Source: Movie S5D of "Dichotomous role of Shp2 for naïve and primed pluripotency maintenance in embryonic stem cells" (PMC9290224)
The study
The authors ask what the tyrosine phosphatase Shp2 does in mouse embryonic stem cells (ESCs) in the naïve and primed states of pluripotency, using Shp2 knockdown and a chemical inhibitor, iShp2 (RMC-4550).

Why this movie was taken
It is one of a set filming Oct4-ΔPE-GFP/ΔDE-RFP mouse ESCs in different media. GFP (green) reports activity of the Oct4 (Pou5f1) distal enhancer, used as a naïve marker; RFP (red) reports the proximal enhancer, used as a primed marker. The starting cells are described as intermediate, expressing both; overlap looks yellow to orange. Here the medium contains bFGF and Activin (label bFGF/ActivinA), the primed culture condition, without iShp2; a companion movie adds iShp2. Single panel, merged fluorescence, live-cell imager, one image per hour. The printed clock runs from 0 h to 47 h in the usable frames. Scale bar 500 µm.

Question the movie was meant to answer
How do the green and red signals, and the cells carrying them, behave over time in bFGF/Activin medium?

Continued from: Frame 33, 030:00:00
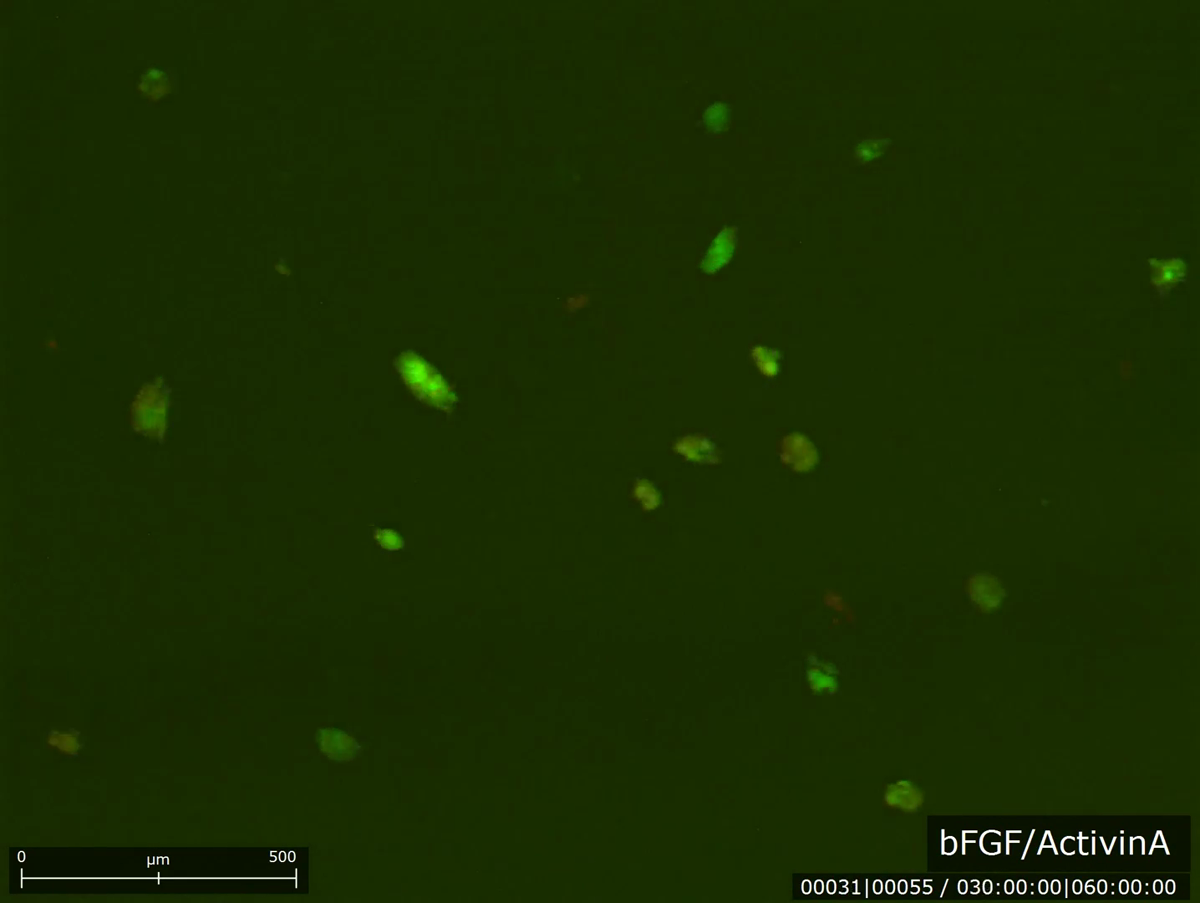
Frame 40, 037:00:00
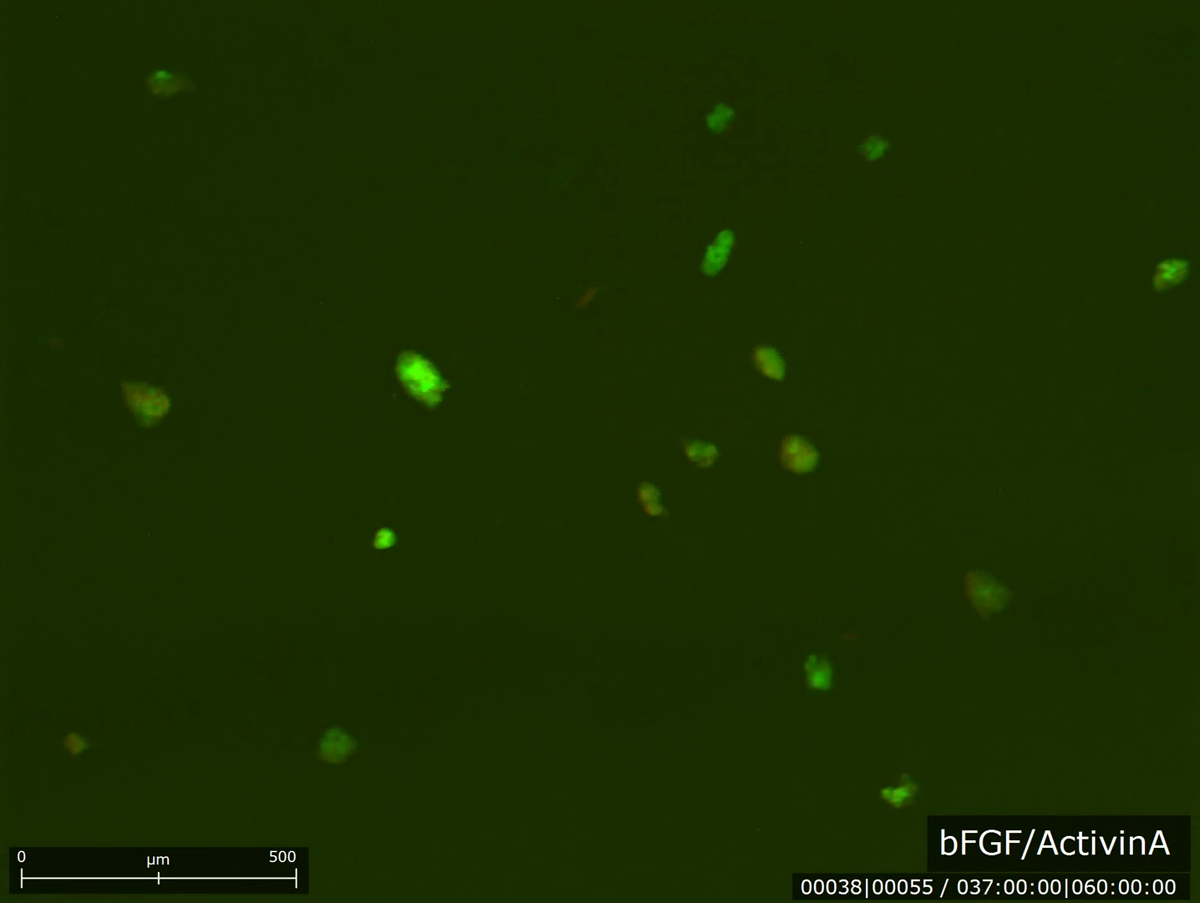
The surviving colonies stay cohesive while continually remodelling, and both Oct4 readouts persist in the mixed ones. The largest GFP-positive colony shortens by about 20 µm and brightens. Compaction concentrates its GFP, but its total GFP also rises by about a sixth while RFP does not, so distal-enhancer output probably continues. A rounded mixed colony gains nearly half again in GFP and about 30% in RFP, suggesting both enhancers remain active as it grows or its cells brighten. The intensely GFP-positive cluster also rounds into a tight, bright body. A lobed mixed colony smooths into an oval by 34 h, so reversible rearrangement explains its lobes better than break-up.

A small mixed colony extends a thin process about 40 µm long by 34 h, then largely withdraws it by 37 h, suggesting an attached cell probing the substrate through actin-driven protrusion, or a retraction fibre.

RFP stands out along one edge of several mixed colonies. A small constant channel offset accounts for thin rims, but one larger dim colony now shows a distinct RFP patch as its total RFP rises by about a third, so local proximal-enhancer activity is likely there. The main RFP-leaning remnant stretches into a streak and shifts by roughly 60 µm, through crawling or drift, then shrinks to a speck; others fade or persist as a streak.

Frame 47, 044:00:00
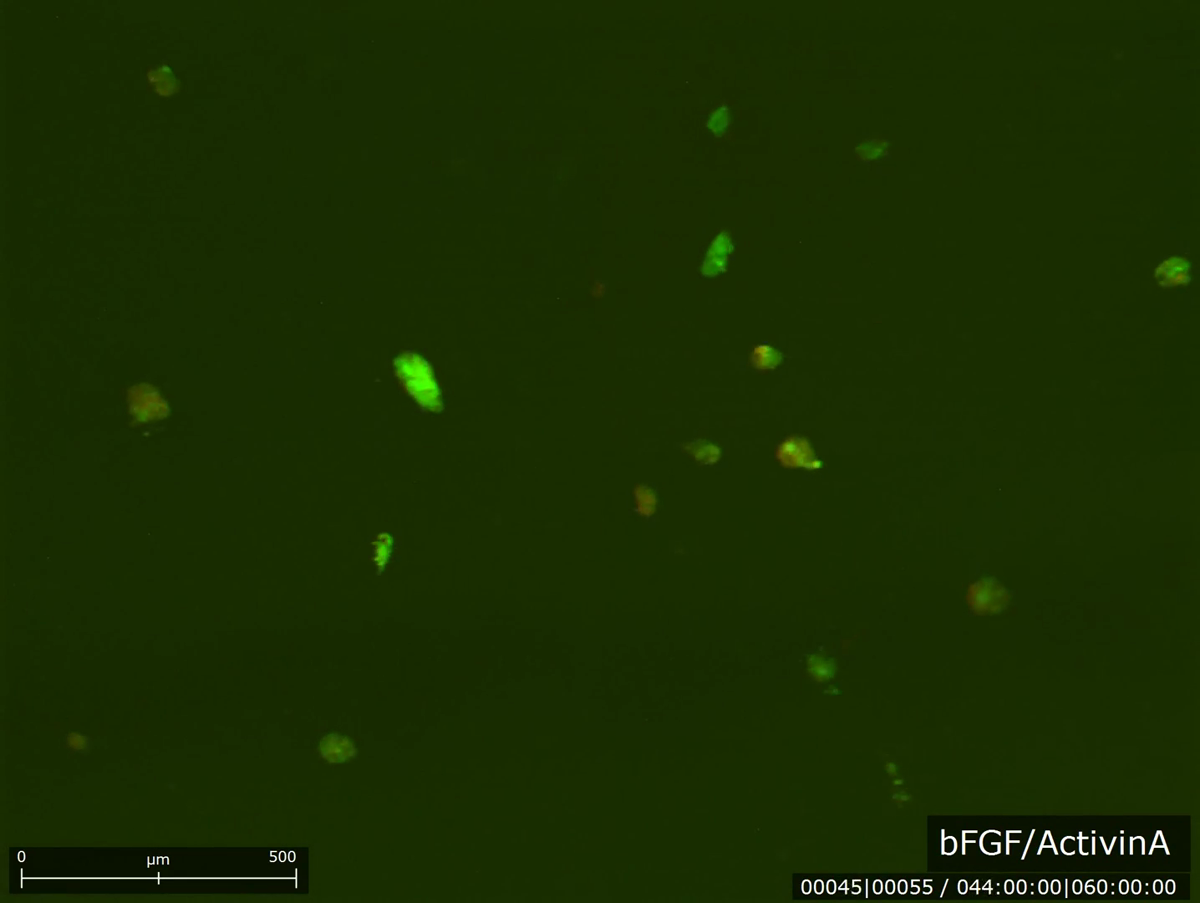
Loss now reaches GFP-positive cells too, so the unequal survival or adhesion I proposed earlier no longer looks specific to RFP-leaning cells. One small GFP-positive colony, the remnant of what began as a large mixed one, loosens from about 39 h, breaks up by 42 h, and ends as a dim string of bodies, which suits death and detachment better than spreading. Another dims and leaves small bodies beside it. The intensely GFP-positive cluster stays compact until 42 h, then stretches within two hours from about 50 to 80 µm, with small projections; spreading or early break-up are possible, and it has recovered from lobing before.

A larger mixed colony becomes spotted by 43 h and pushes out a GFP-bright body at its margin by 44 h, perhaps an extruded or dying cell. A small mixed neighbour loses more than a third of its GFP and leans towards RFP while staying intact, and the large, once ragged colony likewise loses GFP faster than RFP: candidates for distal-enhancer decline, though neither gains RFP. Two other cohesive colonies do gain it, one keeping its distinct RFP patch and the other, earlier almost purely GFP-positive, adding RFP by nearly a half. Shifts towards the proximal enhancer thus appear colony by colony. The largest GFP-positive colony remains cohesive and bright.

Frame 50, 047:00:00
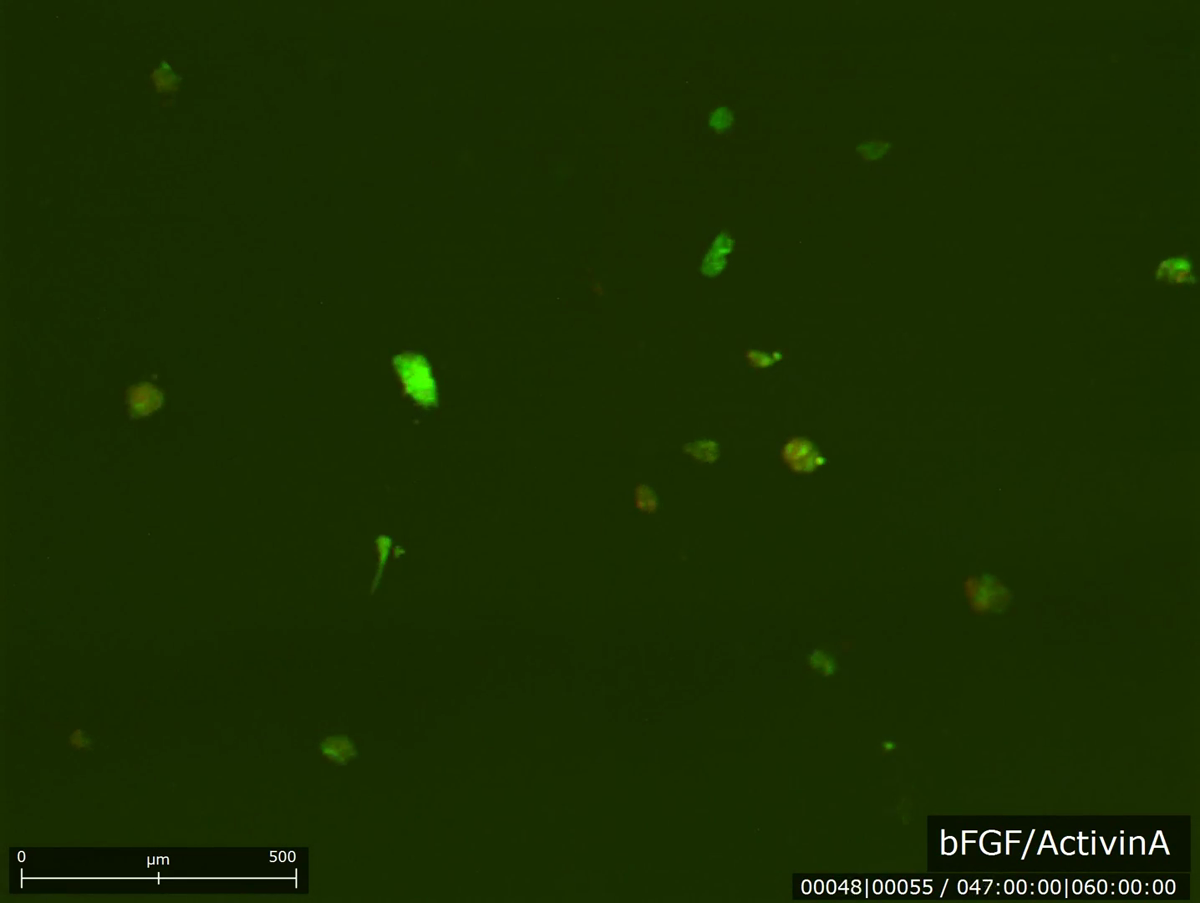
The intensely GFP-positive cluster keeps stretching, growing a tapering process by 45 h and reaching about 100–110 µm by 47 h. This favours attached cells spreading, probably by actin-driven protrusion or by leaving an adhesive retraction fibre, over the wholesale break-up I considered at 44 h. It dims as it thins, and a small body separates beside it, so partial shedding also occurs.

Elsewhere loss continues. A small mixed colony becomes pointed by 45 h, then shrinks and loses a substantial share of both reporters, ending as a remnant with a GFP-bright bead, which suits cell loss better than enhancer switching. The string of GFP-positive bodies dwindles to one, strengthening the case for death and detachment. The larger mixed colony pinches its marginal body nearly free by 46 h yet rounds up intact, probably sealing its contacts.

The largest GFP-positive colony compacts slightly, and its total GFP has levelled off. The dim colony with the RFP patch gains slightly more RFP, and its patch remains separate from the GFP-rich cells, so the two enhancers are used unequally within one colony. By 47 h distal-enhancer GFP persists and RFP does not rise generally, although stable GFP could still mask enhancer decline.

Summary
Mouse ESCs can drive Oct4 through its distal enhancer (GFP, naïve) or proximal enhancer (RFP, primed). In other work, Shp2 promotes ERK signalling in mouse ESCs [PMC2655646], and FGF–ERK with Activin–Smad2/3 favours the primed network. Here a sparse, mixed population first gained RFP, then thinned and diverged. Over 0–17 h colonies spread, contracted and rearranged, probably through cadherin contacts and actomyosin tension, while their summed RFP rose by about three quarters. The strongest RFP-leaning colony more than doubled its total RFP, became spotted, came apart by 27 h and collapsed at 30 h, when a medium change or plate handling probably removed weakly held cells; the companion wells checked shift at about the same hour. Other RFP-leaning colonies and double-positive bodies also dwindled, probably by death or detachment. From about 39 h several GFP-positive colonies shrank or broke up too. Survivors diverged: the largest GFP-positive colony gained GFP steadily, one mixed colony gained both reporters, several shifted towards RFP, and an intensely GFP-positive cluster stretched to about 100–110 µm.

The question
GFP persisted in most surviving colonies to 47 h. RFP rose in most mixed colonies until about 17 h, lifting the summed RFP/GFP ratio from about 0.43 to 0.6, then fell back to about 0.4 as RFP-rich colonies were lost. Colonies became fewer (about 28 to 16) and their total area fell by about 40% (compare 0, 17, 30 and 47 h). In single companion fields, the ratio fell to about 0.03 in LIF+2i, where GFP rose roughly fivefold, and from 0.6 to about 0.13 with iShp2. Primed medium with active Shp2 therefore retained RFP best, which fits Shp2 supporting the primed readout, although colony loss was heavy in both bFGF/Activin fields. Summed RFP also rose early in LIF+2i, by about 30%, so part of the early rise may not depend on FGF/Activin. Stable reporters, a small channel offset and the 30 h disturbance limit interpretation, and single fields cannot establish frequencies.

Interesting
1. The largest GFP-positive colony raises its total GFP about 3.5-fold in primed medium while its RFP/GFP ratio halves (0, 21, 47 h). Compaction cannot create total signal, so growth, distal-enhancer activity or stable GFP must contribute. I am confident of the rise, not its cause. A destabilised reporter with nuclear tracking, plus pERK and Nanog staining, would test this.

2. The strongest RFP-leaning colony accumulates RFP before disintegrating (0–30 h). Proximal-enhancer induction might accompany vulnerability, or dying cells might add autofluorescence late on. The sequence is clear, but it is one colony. Caspase and membrane-integrity dyes, a spectral control and a caspase inhibitor could separate these.

3. Some surviving colonies drift towards RFP: the large round one loses two thirds of its GFP after 18 h while keeping most of its RFP, and another develops a separate RFP patch (30–47 h). Slow enhancer switching or selective loss of GFP-rich cells could do this. I am moderately sure of the drift. Single-cell tracking with a nuclear marker would decide.

